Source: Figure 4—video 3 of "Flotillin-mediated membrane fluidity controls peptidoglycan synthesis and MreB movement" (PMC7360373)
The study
The authors ask what the flotillin proteins FloA and FloT do in the rod-shaped bacterium Bacillus subtilis, looking at membrane fluidity, peptidoglycan (cell-wall) synthesis and the actin-like protein MreB, whose motion along the membrane is used as a marker of elongation-machinery activity.

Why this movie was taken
It is one of six TIRF movies comparing strains with and without flotillins in rich medium (LB), minimal medium, and LB plus benzyl alcohol. This one shows the double flotillin mutant (ΔfloAT, strain 4076) growing exponentially in LB at 37 °C. The only MreB is a xylose-induced, functional mRFPruby-MreB fusion; the single greyscale channel shows its fluorescence close to the coverslip, so bright spots are MreB patches. Cells lie on an agarose pad. Images were taken at 1 per second over 30 s, with continuous illumination (caption exposure: 2 s). The file appears to repeat frames (55 frames, about 28 distinct). No clock or scale bar is visible.

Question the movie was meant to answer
How, if at all, do MreB patches move in cells lacking both flotillins during growth in rich medium, in what direction and how fast?

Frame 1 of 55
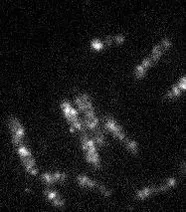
These are *Bacillus subtilis* rods elongating by inserting new peptidoglycan along their side walls. In this bacterium, MreB is known to form short, membrane-bound filaments that associate with the wall-building machinery, including the glycan polymerase RodA and its transpeptidase partners. Synthesis pushes these complexes around the cell's short axis, typically at tens of nanometres per second, so patch motion reports active elongation. These cells lack FloA and FloT, membrane scaffold proteins thought to influence membrane fluidity. The experiment asks whether the machinery still moves around the cell without them, and how fast, when rich medium demands rapid wall growth.

At the start, MreB is unevenly distributed along the membrane facing the coverslip. Most rods carry several patches over a weaker, continuous signal, which probably combines unresolved filaments with dispersed MreB. Some patches lie mid-cell and others near cell ends, with an especially strong one at the end of an otherwise faint rod. Several rods lie end to end, as expected for growing chains, though dim gaps alone cannot distinguish septa from MreB-poor regions. Differences between cells may reflect fusion expression or distance from the coverslip. MreB is therefore still assembled into membrane-proximal patches without flotillins, but one frame cannot show whether they move.

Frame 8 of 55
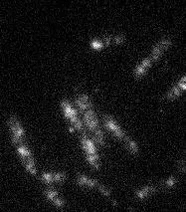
MreB patches are rearranging within a few seconds while the rods themselves stay in place, so the filaments remain dynamic without FloA and FloT. In the upper-left rod of the central cluster, two neighbouring patches become one broader patch. In the rod just below, MreB resolves into a stronger patch and a second one further along, with a dimmer gap between them. The bright patch in the short rod at the end of the lower-left chain fades into a more even signal. Bleaching under continuous illumination could explain fading, but not the local gain.

Patches probably moved partly around the cell and out of the thin illuminated layer, though filament turnover could look similar. At tens of nanometres per second, a few seconds would carry a patch only about one resolution width, so neither direction nor speed can be read yet. The strong patch at the end of the faint rod stays put, perhaps because it is not engaged in side-wall synthesis.

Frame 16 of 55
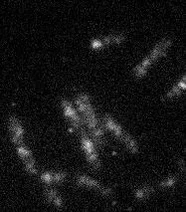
MreB keeps redistributing over these roughly four seconds, and one patch is moving slowly across its rod. In the lower rod of the central cluster, the dominant patch keeps its brightness while MreB elsewhere in the rod dims, and it shifts from just right of the rod's midline to just left of it, toward the side facing the left-hand chain. The shift is about a sixth of the rod's visible width, small but gradual and in the direction expected of filaments carried around the cell by wall synthesis. A small off-cell spot stuck nearby does not share it, so it is not field drift.

MreB also builds up at the lower end of the upper pair's right-hand rod, where filaments could have rotated into the illuminated layer or assembled. Most other patches lose contrast in place. The dim rod beside the cluster fades along its length, and the small spot that lights up beside its lower part lies outside the cell. The fusion is dimming in nearly every cell, including the stationary end patch, so bleaching probably explains much of this and fading alone is weak evidence of movement. The steadier patches might be slow or paused, but a moving filament replaced by another nearby would look similar at this resolution.

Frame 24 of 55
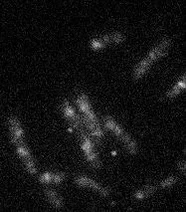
MreB keeps moving and redistributing without FloA and FloT over these roughly four seconds. In the lower cluster rod, the dominant patch continues across the cell toward the side facing the left-hand chain. Since the start, it has shifted by about 40% of the rod's visible width, near 4% per second, while staying at one level along the rod. If that visible strip is 600-800 nm wide, as given for TIRF of this species [PMC6355991], the motion is roughly 25-35 nm per second in projection, close to a published 37 nm per second for MreB filaments [PMC7468405]. Travel around the circumference, driven by wall synthesis, fits best.

In the right-hand rod of the upper pair, diffuse MreB gives way to a stronger, elongated patch near the upper end. Bleaching cannot produce this gain, so filaments probably rotated into the illuminated membrane or assembled there. The patch runs along the cell, whereas MreB filaments in *B. subtilis* are known to lie mostly around it, so it is probably several unresolved filaments. In its left-hand neighbour, the patch becomes more compact as MreB toward the other end fades. The isolated rod near the top right loses much of its lower patch while a modest mid-cell one becomes clearer; separate filaments leaving and arriving would explain this without travel along the cell.

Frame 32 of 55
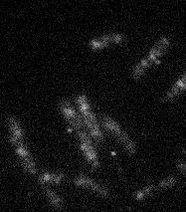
MreB patches come and go at separate sites over these roughly four seconds, and two of them move across their rods in opposite directions. In the lower rod of the central cluster, the long-dominant patch reaches the side wall facing the left-hand chain and dims there, as expected of filaments carried around the cell and out of the illuminated layer. It has now covered about two thirds of the rod's visible width in some 14 seconds. Meanwhile MreB nearer the lower end strengthens. Both are present midway, so one set of filaments seems to leave as another arrives, rather than one patch sliding along the cell.

In the upper pair's right-hand rod, MreB near the upper end keeps its brightness as signal just below thins, and it shifts the other way, away from the left-hand neighbour, by about a quarter of the rod's width. Drift would carry both rods the same way, so this opposition points to movement within cells. MreB filaments are known to travel in both senses around the cell [PMC7468405]. The isolated rod near the top right becomes more punctate, and a small spot appears at its side wall. This may be a filament entering the illuminated membrane, but could be an off-cell particle.

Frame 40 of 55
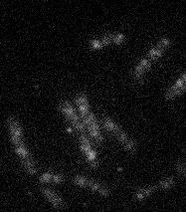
MreB continues to concentrate at particular sites while neighbouring sites empty, so patch turnover persists without FloA and FloT. In the lower rod of the central cluster, the MreB that gathered near the lower end condenses over about four seconds into that cell's strongest patch, as signal nearer the upper end thins where the earlier patch reached the side wall. Its brightening cannot be bleaching. Filaments probably converged there as they moved around the cell, or new ones assembled. In the upper pair's right-hand rod, the patch near the upper end edges a little further from its left-hand neighbour while weakening, continuing its slow passage across the cell. The dim rod beside the cluster resolves from a diffuse band into a small patch near its upper end, and the short top rod strengthens at one end.

The isolated rod near the top right now has separate patches, and its side-wall spot has gone. Similar off-cell spots appear and fade over the same interval, so that spot was more likely debris or free fluorophore than an arriving filament.

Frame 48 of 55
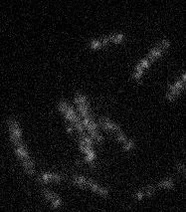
MreB leaves some sites while building up at others, so the membrane-proximal pool still turns over in cells without FloA and FloT. In the isolated rod near the top right, MreB at the upper end fades as signal builds gradually toward the lower end. The dim rod beside the cluster loses its recently resolved upper patch and gains one near its lower end, and the lowest rod at the lower left also strengthens at one end. These gains oppose bleaching. Because they appear in place, separate filaments rotating into view or assembling locally explain them better than travel along the cell.

In the lower cluster rod, the end patch weakens and broadens. Its apparent step toward one side wall is largely shared by the whole field, which drifts slowly the same way, so this patch gives no reliable sign of movement around the cell. In the upper pair's right-hand rod, the faint MreB near the upper end lies further toward the far side wall, consistent with the crossing seen earlier. The spot beside the cluster stays fixed relative to the cells and dims, consistent with adsorbed off-cell material.

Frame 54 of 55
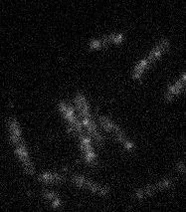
MreB is still gathering at some sites and thinning at others over these last three seconds or so, so patch turnover lasts to the end of the movie without FloA and FloT. In the lower rod of the central cluster, a patch strengthens gradually at the upper end, beyond the site the first patch vacated at the side wall, while the lower-end patch stays. The dim rod beside the cluster condenses MreB into a compact spot at its lower end as signal further up fades, and the upper-left cluster rod brightens again toward its upper end. These gains oppose bleaching, and filaments rotating into view or assembling locally would both explain them.

MreB therefore remains dynamic in this mutant. A few patches were slow and isolated enough to follow across their rods, in opposite directions in different cells, as expected if wall synthesis still carries filaments around the cell. Many others stay in place or change too quickly or too close together to follow. Whether flotillins alter the speed needs many such tracks in both strains.

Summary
*B. subtilis* elongates by inserting peptidoglycan along its side walls. Membrane-bound MreB filaments accompany the synthetic enzymes, and in other work wall synthesis drives them around the short axis. Without FloA and FloT, MreB still forms membrane-proximal patches, which rearrange and in places move across the rods throughout the roughly 27 s sampled (28 images, one per second).

By about 8 s, the lowest rod has lost its bright upper patch, and the lower rod of the central cluster has a dominant upper patch that is already shifting sideways. By about 14-16 s that patch reaches the side wall and dims, as MreB builds toward the lower end, where it condenses by about 20 s. From about 8 s, a patch in the upper pair's right-hand rod moves the opposite way across its cell. By about 27 s a new upper patch has strengthened in the lower cluster rod, while MreB concentrates at the lower ends of the rod beside the cluster and the lowest rod. Local gains against general dimming cannot be bleaching. Filaments rotating into the illuminated membrane or assembling locally would both explain them. The field drifts by about a quarter of a rod's width, but slowly and in one direction, so it cannot explain opposed movements.

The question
Partly answered. MreB patches still move without flotillins, and the clearest movements run across the rods, perpendicular to the long axis. Between frames 1 and 30, one patch in the lower cluster rod covers about two thirds of its rod's visible width, at 4-5% of that width per second. If the visible strip is 600-800 nm wide [PMC6355991], that is roughly 25-40 nm per second in projection. This is an estimate without a scale bar, and it favours slow patches because long exposure blurs fast ones. A patch in the neighbouring rod moves the other way, and movement in both senses is known for MreB [PMC7468405]. Many patches could not be followed. The matching flotillin-containing movie shows similar slow cross-rod tracks, with no difference in speed resolvable from about ten in each. That is too few to exclude a flotillin effect.

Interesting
1. MreB stays concentrated at one end of the short top rod throughout, dimming while the opposite end becomes comparably bright. It may be idle filaments, an aggregate or division-associated MreB. Persistence is clear; its cause is uncertain. Photobleaching recovery, with membrane and wall-synthesis labels, could distinguish these.

2. In the left-hand chain, MreB near an apparent cell junction stays brighter than its surroundings for the whole movie, although both fade in step. Successive filaments may use a favoured site, or one patch may be paused. I am moderately sure of the site, but not of the explanation. Single-molecule tracking with a septal marker would test this.

3. Late MreB gains occur near the ends of several rods, including the lowest rod and the one beside the cluster. These may reflect local filament assembly, or chance arrivals and cell tilt. Confidence is low with so few cells. Mapping patch births along many cells, with and without flotillins, would show any bias.

